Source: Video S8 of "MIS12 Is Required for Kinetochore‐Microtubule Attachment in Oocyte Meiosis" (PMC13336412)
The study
The authors delete Mis12 in mouse oocytes (Mis12 flox/flox; ZP3-Cre) and test what the protein does in meiosis, partly by injecting mRNAs into the deleted oocytes and filming them.

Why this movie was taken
It belongs to an add-back experiment. It shows one live Mis12-deleted oocyte injected with wild-type Mis12 mRNA; companion movies show a Mis12-deleted oocyte without it and one given an Ndc80-Mis12 fusion. Green is EGFP-MAP4 (microtubules); magenta is H2B-mCherry (chromosomes). Injected oocytes were held in IBMX for at least 3 h, then washed into M2 medium and filmed. Single panel, confocal, 15 z-slices 3 µm apart, one frame every 10 min; the printed clock runs from 0 to about 13 h 22 min. Scale bar probably 20 µm, as in the matching figure.

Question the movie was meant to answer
How do the spindle and chromosomes behave during meiotic maturation when Mis12 mRNA is supplied to a Mis12-deleted oocyte?

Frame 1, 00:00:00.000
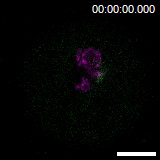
This fully grown mouse oocyte is at, or only just leaving, prophase I arrest, the germinal vesicle stage. H2B-mCherry shows chromatin wrapped around a round, chromatin-poor body, most likely the nucleolus, with further clumps nearby, all within a region about the size of a germinal vesicle; individual bivalents cannot yet be told apart. EGFP-MAP4 is diffuse in the cytoplasm apart from one cluster beside the chromatin, probably a perinuclear microtubule-organizing centre. There is no spindle. The nuclear envelope is unlabelled, so whether it is still intact is uncertain.

IBMX maintains arrest by keeping cAMP high; after washout, CDK1 activation normally breaks down the envelope and condenses the chromosomes. Mouse oocytes lack centrioles, so many organizing centres and chromatin-driven microtubules build a ball that becomes bipolar. Kinetochores then attach the bivalents, which align, and anaphase I sends one set into a small polar body before the oocyte arrests at metaphase II.

MIS12 belongs to the complex that links inner-kinetochore chromatin to NDC80, which grips microtubules. This oocyte lacks its own Mis12 gene but received wild-type mRNA, so the test is whether resupplied protein supports spindle assembly, alignment and division. Nothing here shows rescue yet.

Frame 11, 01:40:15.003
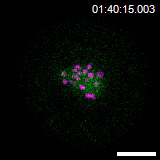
The oocyte has resumed meiosis and entered prometaphase I. Within 20 minutes the chromatin ring around the nucleolus collapsed into compact clumps, and these have since resolved into separate bodies, most of them probably bivalents. This fits CDK1-driven condensation and nucleolar disassembly. The envelope has very probably broken down, because EGFP-MAP4 now fills the space among the chromosomes.

The microtubules grew from the perinuclear cluster, which enlarged first. A weaker patch appeared on the far side by about 50 minutes, and by 70 to 80 minutes they formed one broad mass with many chromosomes spread around its edge. Organizing centres and chromatin-driven nucleation probably both contribute. In normal mouse oocytes, chromosomes are likewise pushed outward over the early microtubule ball.

The ball has no clear poles and the chromosomes no plate, as expected this early. These steps depend little on stable end-on kinetochore attachment, so they do not yet test the resupplied MIS12; alignment will.

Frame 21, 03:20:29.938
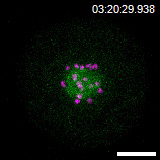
The oocyte is still in prometaphase I, rounding up its microtubule ball without yet choosing poles. At about 2 h, EGFP-MAP4 marked a lopsided mass with a dense part and a weaker lobe, about 25 by 16 µm. These had merged by 2.5 h, and the mass is now a rounder ball, about 20 µm across. Its projected area has hardly changed, so this is mainly a change of shape, probably with motors drawing the microtubules together. The ball looks stronger, but EGFP-MAP4 in the surrounding cytoplasm has risen even faster, so continued translation of the injected reporter explains this without extra microtubules.

As the ball rounded up, the bivalents became more dispersed: many now sit at its rim, including a row along one side. Chromosomes that appear inside may lie on its near or far surface, since this is probably a z-projection. Chromokinesins and growing microtubules probably push the arms outward. Since about 2 h 50 min, most bivalents have moved only slightly.

In normal mouse oocytes, a ball with peripheral chromosomes precedes bipolarization, often for hours. The absence of poles and a plate is therefore not yet a defect, and MIS12 rescue remains untested.

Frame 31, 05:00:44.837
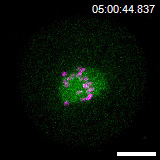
The oocyte is now breaking the symmetry of its microtubule ball and probably starting to build a bipolar spindle. Until about 4 h 10 min the ball stayed round, with bivalents scattered over it. From then it elongated gradually, from about 22 to 25 µm with its width held near 18-19 µm, so its projected area grew too. Its two ends are broad and unfocused. Motors such as kinesin-5 probably slide antiparallel microtubules apart as organizing centres sort to opposite sides. EGFP-MAP4 keeps rising in cytoplasm and ball together, so its brightness does not show a denser array.

The bivalents are beginning to congress. Many have left the rim for a loose, oblique band across the elongated mass, while several remain off it, including one near an end. Some of this regrouping could reflect the spindle turning in the projection.

In mouse oocytes, kinetochore NDC80 recruits PRC1 to aid meiosis I bipolarization (PMC7253481), so this step may test MIS12 earlier than I suggested. Elongation and partial gathering are compatible with rescue, but stable attachments and a plate are not yet shown.

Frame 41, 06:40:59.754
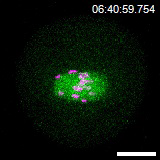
The oocyte now has a bipolar meiosis I spindle and is in late prometaphase. EGFP-MAP4 marks a narrower, denser barrel with two broad ends, consistent with motors and crosslinkers bundling the microtubules.

Congression came in two phases. Within about 30 minutes most bivalents gathered into a loose central band, which has since changed little. A few stragglers stayed near one end until about 6 h 10 min; then one moved along the spindle's outer edge toward the equator. Such gliding is probably driven by CENP-E on laterally attached kinetochores, though spindle rotation in the projection may contribute. At least two bivalents still lie toward that end.

Several bivalents look elongated along the spindle axis, as expected if homologous kinetochores are pulled toward opposite poles, but kinetochores are unlabelled and tension is unproven. This supports working attachments and MIS12 rescue more than before. The plate remains incomplete, there is no anaphase, and the comparison with uninjected deleted oocytes is still needed.

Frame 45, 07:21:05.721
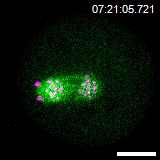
The oocyte has entered anaphase I and is pulling its homologous chromosomes apart. By 7 h 01 min most bivalents formed a central plate, many of them stretched along the spindle axis. By 7 h 11 min they had resolved into many smaller bodies around the equator, and ten minutes later two sets lay about 17-18 µm apart. This fits APC/C activation, with separase cutting arm cohesin. EGFP-MAP4 marks a longer spindle, about 32 µm against 27 µm, with sparser microtubules between the sets, and one pole has shifted toward the cortex. There is no polar body yet.

Two chromosome bodies, probably bivalents, never congressed. They sat just beyond that pole before anaphase and remain there, each with roughly the H2B signal of a whole bivalent, so they are probably undivided. Perhaps both homologues attached to the same pole, or attachment failed. The spindle checkpoint of mouse oocytes is described as weak toward a few misaligned chromosomes (PMC3898714), though its robustness is debated (PMC3220673). Anaphase began within about ten minutes of the plate, leaving little time for correction.

Orderly separation strongly suggests working kinetochore attachments for most bivalents, consistent with substantial MIS12 rescue, but the stragglers put this oocyte at risk of aneuploidy.

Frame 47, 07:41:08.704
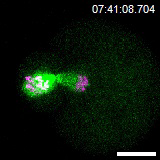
The oocyte has moved from anaphase I into cytokinesis and is extruding its first polar body. Within ten minutes the cortex over the near pole bulged around one chromosome set, and a furrow now pinches the spindle between the sets. Elsewhere in mouse oocytes, Ran-GTP from nearby chromatin remodels the cortex and spindle signals activate RhoA, driving an actomyosin ring; neither is labelled here. The sets moved from about 17-18 to 23 µm apart meanwhile, so most segregation preceded furrowing but an appreciable part continues with it.

EGFP-MAP4 shows microtubules converging at the neck, with the densest array on the polar-body side, probably midzone bundles being compacted. Cytoplasmic separation is not yet shown. The set remaining in the oocyte has drawn into a compact cluster.

Both stragglers have been carried into the polar body, where they blur into its chromosomes. If they are undivided bivalents, the egg loses two chromosomes. Resupplied MIS12 is thus compatible with asymmetric division, but perhaps not error-free segregation.

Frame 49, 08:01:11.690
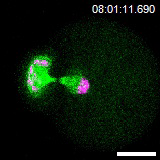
The oocyte is now in telophase I: the spindle has been squeezed into what is probably a midbody, joining the polar body to the egg. EGFP-MAP4 marks two cones of microtubules tapering to the neck, with a waist between them where labelling has dropped sharply in the last ten minutes but still exceeds the cytoplasm. Tightly packed PRC1 and kinesin overlap could exclude MAP4 there, or the microtubules may be breaking; abscission is not demonstrated.

The polar-body chromosomes moved away from the neck, in the first ten minutes, and fanned into an arc around the distal side of the dense microtubule cone. The main sets went from about 23 to 26 µm apart and then stopped separating. Midzone sliding or microtubule pushing probably contributes. The stragglers can no longer be distinguished in the arc.

The egg's set has compacted into one dense cluster with no visible lagging chromosomes. Meiosis I has thus progressed to late telophase with MIS12 supplied, but accuracy remains unproven.

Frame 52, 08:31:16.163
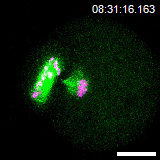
The oocyte is leaving telophase I, and the two halves of its divided spindle are now reorganizing separately. In the polar body, the EGFP-MAP4 cone lost its point toward the neck within about 20 minutes and became an oblique, dense band roughly 25 µm long beside the egg. Loss of midzone bundles probably frees these microtubules to regroup, while the zona pellucida may press the polar body flat; tilting in the projection could add to this. Its chromosomes remain scattered, condensed bodies along the band.

The egg's microtubules still taper to the neck, so a midbody tether probably persists and abscission remains unproven. Their cone has become shorter and broader, and by the last frame the chromosome cluster is slightly wider and looser, perhaps beginning to rearrange for meiosis II. Neither set shows decondensation into a nucleus, as expected when CDK1 activity rises again without an interphase. No bipolar metaphase II spindle is evident, and the stragglers remain untraceable, so this adds little about MIS12.

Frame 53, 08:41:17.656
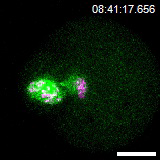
The polar body's microtubules and chromosomes have been rearranged as a unit: in ten minutes the long band became a shorter oval, about 20 by 12 µm, tilted the other way, with condensed chromosomes spread across it. The polar body probably swivelled, so that we now view its spindle remnant from another side, although its microtubules may also have contracted and re-sorted. This speed makes steady flattening by the zona, which I suggested earlier, a less likely cause of the band.

In the egg, the old half-spindle persists as a neck-side cone. Its EGFP-MAP4 signal has dropped by about a third in this one step, but the egg's H2B-mCherry signal has dimmed too, so the structure has probably tilted or shifted in depth along with the polar body; disassembly is not shown. A faint strand and a small dense spot still point to the neck, probably midbody-flanking microtubules. The swivel has brought the polar body closer in projection, so abscission remains unresolved.

The egg's chromosomes still form a compact bar, about 10 by 6 µm, across the old spindle axis. With little microtubule signal on its inner side, this is not yet a metaphase II plate.

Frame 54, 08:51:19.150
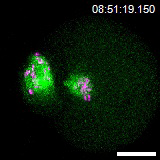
The egg is starting to reorganize its chromosomes for meiosis II. In ten minutes its compact chromosome bar loosened into a cluster about 12 by 9 µm with single bodies visible, much as chromosomes become individually distinct at the onset of prometaphase II in wild-type eggs (PMC6680117). EGFP-MAP4 and H2B-mCherry in the egg are both back near their levels of twenty minutes ago, as expected if the previous dimming was a change of view, so spindle rebuilding is not yet evident. The microtubules still taper toward the neck: there is one old pole and no bipolar spindle.

At the cluster's edge lie two parallel rods, about 3 µm long. They may be sister chromatids whose arms parted when arm cohesin was cut, or two neighbouring chromosomes.

The polar body has reoriented again, supporting a swivel, although its microtubules are also re-sorting: they now concentrate toward the egg, with chromosomes mostly scattered around the edge. The strand across the neck is gone, leaving about 5 µm with no more signal than cytoplasm. This favours loss of the microtubule bridge, but membrane abscission remains unproven.

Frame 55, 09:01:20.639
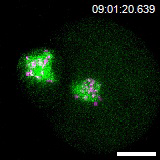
The egg has dismantled its old half-spindle and is now in what is probably prometaphase II, gathering microtubules into a new ball around its chromosomes. EGFP-MAP4 no longer tapers to the neck: the old pole's point is gone, and microtubules now reach the inner side of the chromosomes, forming a compact mass about 14 by 11 µm. Chromatin-driven nucleation and surviving organizing centres probably both contribute; this mass formed within about 20 minutes, whereas the meiosis I ball took more than an hour, perhaps because it reuses existing microtubules.

The chromosomes have spread through the mass as separate bodies, with a few at its rim, one on the neck side. The two parallel rods no longer lie side by side; if two bodies at the inner edge are the same pair, they were more likely neighbouring chromosomes than joined sister chromatids.

The polar body's microtubules have become a compact, squarish mass with scattered chromosomes and no clear poles. The gap between the two arrays has widened to 9-10 µm with nothing above cytoplasmic signal across it, but the polar body has also moved, so this adds little about the bridge. MIS12's next test is alignment in meiosis II.

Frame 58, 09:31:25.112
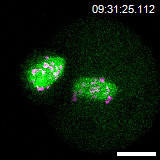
The egg is turning its meiosis II microtubule ball into what is probably an early bipolar spindle, though its poles are still broad. The EGFP-MAP4 mass lengthened steadily from about 14 to 21 µm while staying about 11 µm wide, mostly by extending its inner end into the egg. Kinesin-5 sliding and added microtubules at that end are likely causes. In mouse oocytes, bipolarization in meiosis II can proceed by kinetochore-independent pathways (PMC7253481), so this elongation does not itself test MIS12.

The chromosomes have not congressed. They spread along the lengthening axis, with a loose central group and pairs of bodies persisting beside each end. MIS12 therefore has not yet passed its meiosis II alignment test, but it is early prometaphase II, so this is not yet a defect.

In the polar body, the microtubules became an oval with scattered, condensed chromosomes and no plate. One chromosome lay free of them, toward the egg, for one frame; it probably belonged to the polar body and was recaptured, though its source is uncertain. No microtubule strand between polar body and egg has returned.

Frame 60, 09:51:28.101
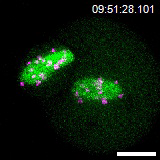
The egg is extending its meiosis II spindle and starting to congress its chromosomes. The EGFP-MAP4 mass lengthened further, to about 25 µm at roughly the same width, which strengthens the bipolar reading, although both ends remain broad. Near its middle, several chromosomes now form a loose band across the spindle, clearer in the last ten minutes than the first. One or two bodies by the inner end probably glided along the outer edge to join it, perhaps carried by CENP-E.

Others remain off the band: two at the inner end, where at least one has newly appeared, and several toward the neck. Early prometaphase chromosomes often shuttle before bi-orienting, so this is partial evidence of working attachments, not a passed MIS12 test.

The polar body's microtubules stretched over both ten-minute steps, from about 22 to 30 µm, while narrowing. Its chromosomes stayed scattered without a plate. Active sliding is plausible because its cytoplasm probably shares the egg's high CDK1 activity, but another swivel could contribute.

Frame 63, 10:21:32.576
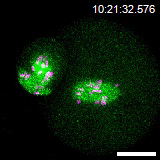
The egg has stopped lengthening its meiosis II spindle and is now redistributing chromosomes along it. The EGFP-MAP4 barrel stays about 25 µm long with broad ends, so outward sliding is probably balanced by inward forces and microtubule loss at the poles. Of two chromosomes at the inner end, one left between 10:01 and 10:11, probably moving toward the equator; the other has stayed. About three remain near the neck-side end, and the central group is still a loose band rather than a plate. Congression is slow and incomplete, so resupplied MIS12 has not yet passed this test.

The polar body kept its long band until 10:11; within ten minutes the microtubules appeared as a three-lobed mass with condensed chromosomes scattered across the lobes. Such speed again suggests a swivel, revealing a broad, perhaps multipolar array previously seen edge-on, although arms could have formed rapidly. My earlier inference of active stretching is therefore weaker. Its lower edge follows a curved boundary, probably the cortex confining it.

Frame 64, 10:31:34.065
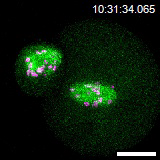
The egg is still in prometaphase II, exchanging chromosomes between the spindle ends and the middle without completing a plate. Its spindle stays about 24 µm long with broad ends. One chromosome formerly at the neck-side rim has probably travelled about 6 µm along the outer edge toward the equator, consistent with lateral gliding. Another now sits at the neck-side tip, and a second body has appeared near the inner end, where the original straggler remains. Movement in both directions suggests that attachments are forming and being lost or corrected, although kinetochores are unlabelled and identities are uncertain between frames. MIS12's alignment test remains unpassed.

In the polar body, the three-lobed array became a single oval, about 19 by 16 µm, away from the cortex it had lined. Its condensed chromosomes now lie mostly around the rim, crowded on one side. Another swivel or withdrawal of the arms could explain this, so the earlier lobes are weak evidence of a stable multipolar spindle.

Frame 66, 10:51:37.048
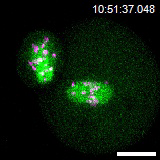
The egg is now congressing most of its meiosis II chromosomes, and the central band has become more plate-like. Most of this happened in the first ten minutes: the body near the lower side of the inner end and one at the outer rim probably joined the band, each travelling about 3–5 µm, while the other inner-end straggler moved partway along the spindle's edge and then stalled. The spindle stays about 24 µm long with broad ends, so this reflects chromosome transport rather than elongation. It strengthens the case that resupplied MIS12 supports attachment here. However, two chromosomes remain near the neck-side end, with a third between them and the band, so alignment is incomplete and bi-orientation unproven.

The polar body's round array first reappeared as a long band while the polar body shifted, probably another swivel. Its orientation then held while EGFP-MAP4 became concentrated toward the neck, leaving several chromosomes among sparse microtubules at the far end. That step is more likely real microtubule redistribution, still without a plate.

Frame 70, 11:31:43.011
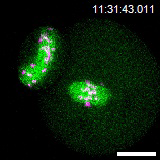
The egg has brought nearly all its meiosis II chromosomes to mid-spindle and is approaching metaphase II. The neck-side stragglers stayed put for ten minutes, then cleared that end within the next ten, probably joining the central group. A body seen nearer that end at 11:21 may be one drifting back, but none remains there now. One chromosome still hovers at the inner-end rim, and the group is a loose band about 8–9 µm wide rather than a thin plate, as if many chromosomes still oscillate. The spindle tilted slightly and appears shorter, near 21–22 µm; modest contraction or tilt out of the projection could explain this. Resupplied MIS12 thus looks compatible with near-complete congression, although bi-orientation remains unproven.

The polar body's microtubules appeared as a bent, two-lobed array, a compact oval, a 30 µm band, then a curved band bulging toward the egg. Swivelling and flexing probably combine. The earlier concentration toward the neck was therefore only temporary. Its condensed chromosomes remain spread along the array without a plate.

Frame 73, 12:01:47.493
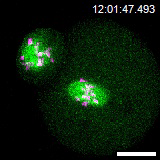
The egg's meiosis II spindle has settled near metaphase. Its last inner-end straggler stayed at the rim until 11:41, moved about 3 µm toward the equator in the next ten minutes, and has not reappeared there, so it probably joined the central group. The spindle holds near 21 µm, which fits balanced microtubule growth, sliding and loss. The chromosome band tightened at 11:51 and then loosened again to roughly 10 µm, with bodies at the rim slightly off the equator. This could reflect oscillation or a tilted plate, so sister bi-orientation remains unproven. Congression is nonetheless close to complete, which strengthens MIS12 rescue without showing full precision. Chromosomes have not separated; the normal metaphase II arrest depends on EMI2 restraining APC/C.

The polar body's long microtubule band straightened and bent again, then within ten minutes appeared as a roundish mass about 16 µm across. Another swivel probably dominates, with some flexing. Its chromosomes remain condensed and irregularly scattered, and still form no plate.

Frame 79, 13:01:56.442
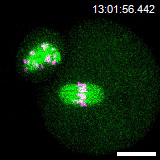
The egg has brought nearly all its chromosomes into what now looks like a metaphase II plate. Congression was gradual and not one-way: at 12:11 one body appeared again about 7 µm toward the inner pole, was gone ten minutes later, and another inner-side body stayed off the plate until 12:31 and joined within ten minutes. The chromosome group narrowed from about 10 to 5 µm. The plate has persisted for 20 minutes without separating, compatible with the onset of EMI2-dependent arrest. The EGFP-MAP4 barrel also swung by about 15-20° and lengthened slightly, to about 22-23 µm, so tilt out of the projection may explain part of the earlier broad band. Some chromosomes look elongated along the spindle axis, as sister kinetochores under tension would make them, though tension is not measured.

From the first loose ball, congression has taken about 3 h 40 min, against 70 ± 20 min reported for wild-type mouse eggs (PMC6680117). This is the strongest evidence yet that resupplied MIS12 supports meiosis II attachment, but perhaps less efficiently than normal; correct chromosome number remains unproven.

The polar body's array again alternated between compact and elongated views, ending bent, with scattered chromosomes. Because it probably inherited MIS12 too, its lack of a plate more likely reflects its disorganized spindle or confined cytoplasm than missing MIS12.

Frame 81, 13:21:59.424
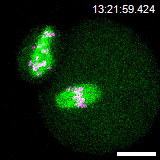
The egg holds its metaphase II spindle without anaphase, as expected from the normal EMI2-dependent arrest, which is inferred rather than tested here. Its barrel tilted by roughly 15° at nearly constant length, about 22-23 µm, and the plate mostly turned with it. One chromosome at the edge nearest the polar body crept toward the neck-side pole, ending about 4 µm off the equator. It may be oscillating or correcting a faulty attachment.

The polar body's array went from oval to a tapered band about 27 µm long, probably by swivelling with some reshaping. Its condensed chromosomes still form no plate.

By the end of the movie, this Mis12-deleted oocyte, given Mis12 mRNA, has built a bipolar spindle, divided asymmetrically and nearly realigned its chromosomes. In the study's companion movies, two deleted oocytes without rescue mRNA also elongate a spindle and form a polar body, but their chromosomes stay scattered in both divisions. Alignment, rather than bipolarity or polar body extrusion, is therefore what supports functional rescue in this cell, and the meiosis I stragglers leave euploidy in doubt.

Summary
A mouse oocyte must turn a centriole-free microtubule mass into a bipolar spindle, attach its chromosomes through kinetochores, and divide twice without an interphase. MIS12 helps link chromatin to microtubule-gripping NDC80. This oocyte began with chromatin around its nucleolus; within about 20 minutes the ring collapsed, and by 1 h 20 min bivalents surrounded an EGFP-MAP4-marked ball. EGFP-MAP4 kept accumulating in the cytoplasm throughout, so brightness alone does not report microtubule amount. The ball elongated from about 4 h 10 min and became a bipolar barrel by 6 h 40 min. Most bivalents had aligned by 7 h 01 min, and homologues were clearly separated by 7 h 21 min. A furrow at 7 h 41 min cut off a polar body, which took two stragglers. The egg dismantled its half-spindle and gathered a new ball by 9 h 01 min, lengthened it until 9 h 51 min, and slowly congressed its chromosomes. A plate formed at about 12 h 41 min and remained, apart from one offset chromosome, until 13 h 22 min, consistent with metaphase II arrest. The polar body's chromosomes stayed condensed and scattered.

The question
With Mis12 mRNA supplied, the deleted oocyte built a bipolar spindle, aligned most bivalents, separated homologues, divided asymmetrically and formed a second spindle with a nearly complete plate. The key frames are 6 h 40 min to 7 h 21 min (alignment and anaphase I) and 12 h 41 min to 13 h 22 min (metaphase II). In two companion movies, Mis12-deleted oocytes without rescue mRNA also elongated spindles and extruded polar bodies, but their chromosomes stayed scattered in both divisions and never formed a plate. Alignment is therefore what Mis12 mRNA appears to restore. Rescue looks substantial but not complete: two bodies with the H2B signal of whole bivalents sat beyond a pole at 7 h 21 min, and meiosis II congression was slow. This is one oocyte, with no MIS12 or kinetochore label. Every other video number in the set is assigned to another file, so its identity as Video S8 is secure by elimination.

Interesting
1. Anaphase I began with two probable bivalents beyond one pole and within about ten minutes of a plate, roughly 7 h after chromatin collapsed. Two companion control oocytes took about 9.5-10 h, one holding its plate for over four hours; two deleted oocytes took about 5-7.5 h. Resupplied MIS12 may restore attachment better than checkpoint delay, leaving the egg aneuploid. The timing is clear in these few cells; the cause is a guess. Kinetochore and MAD2 imaging at graded Mis12 doses, then chromosome counts in egg and polar body, would test this.

2. Meiosis II microtubules regrouped within about 20 minutes, yet alignment took about 3 h 40 min more, against 70 ± 20 min reported in wild-type eggs (PMC6680117). Bipolarity in meiosis II can form without kinetochores (PMC7253481), so limited MIS12 could slow congression without slowing assembly. Different imaging conditions could also contribute. Comparing wild-type oocytes and graded MIS12 doses with labelled kinetochores would help.

3. The polar body, about 30 µm long, kept dense microtubules and condensed chromosomes but never formed a visible plate. Polar-body chromosomes also stayed scattered in a companion control oocyte, so this is probably not a MIS12 defect. It may retain high CDK1 activity while lacking the space or organizing centres for a stable bipolar spindle. Swivelling makes its architecture uncertain. Fast three-dimensional imaging with pole markers and a CDK1 sensor could separate these explanations.

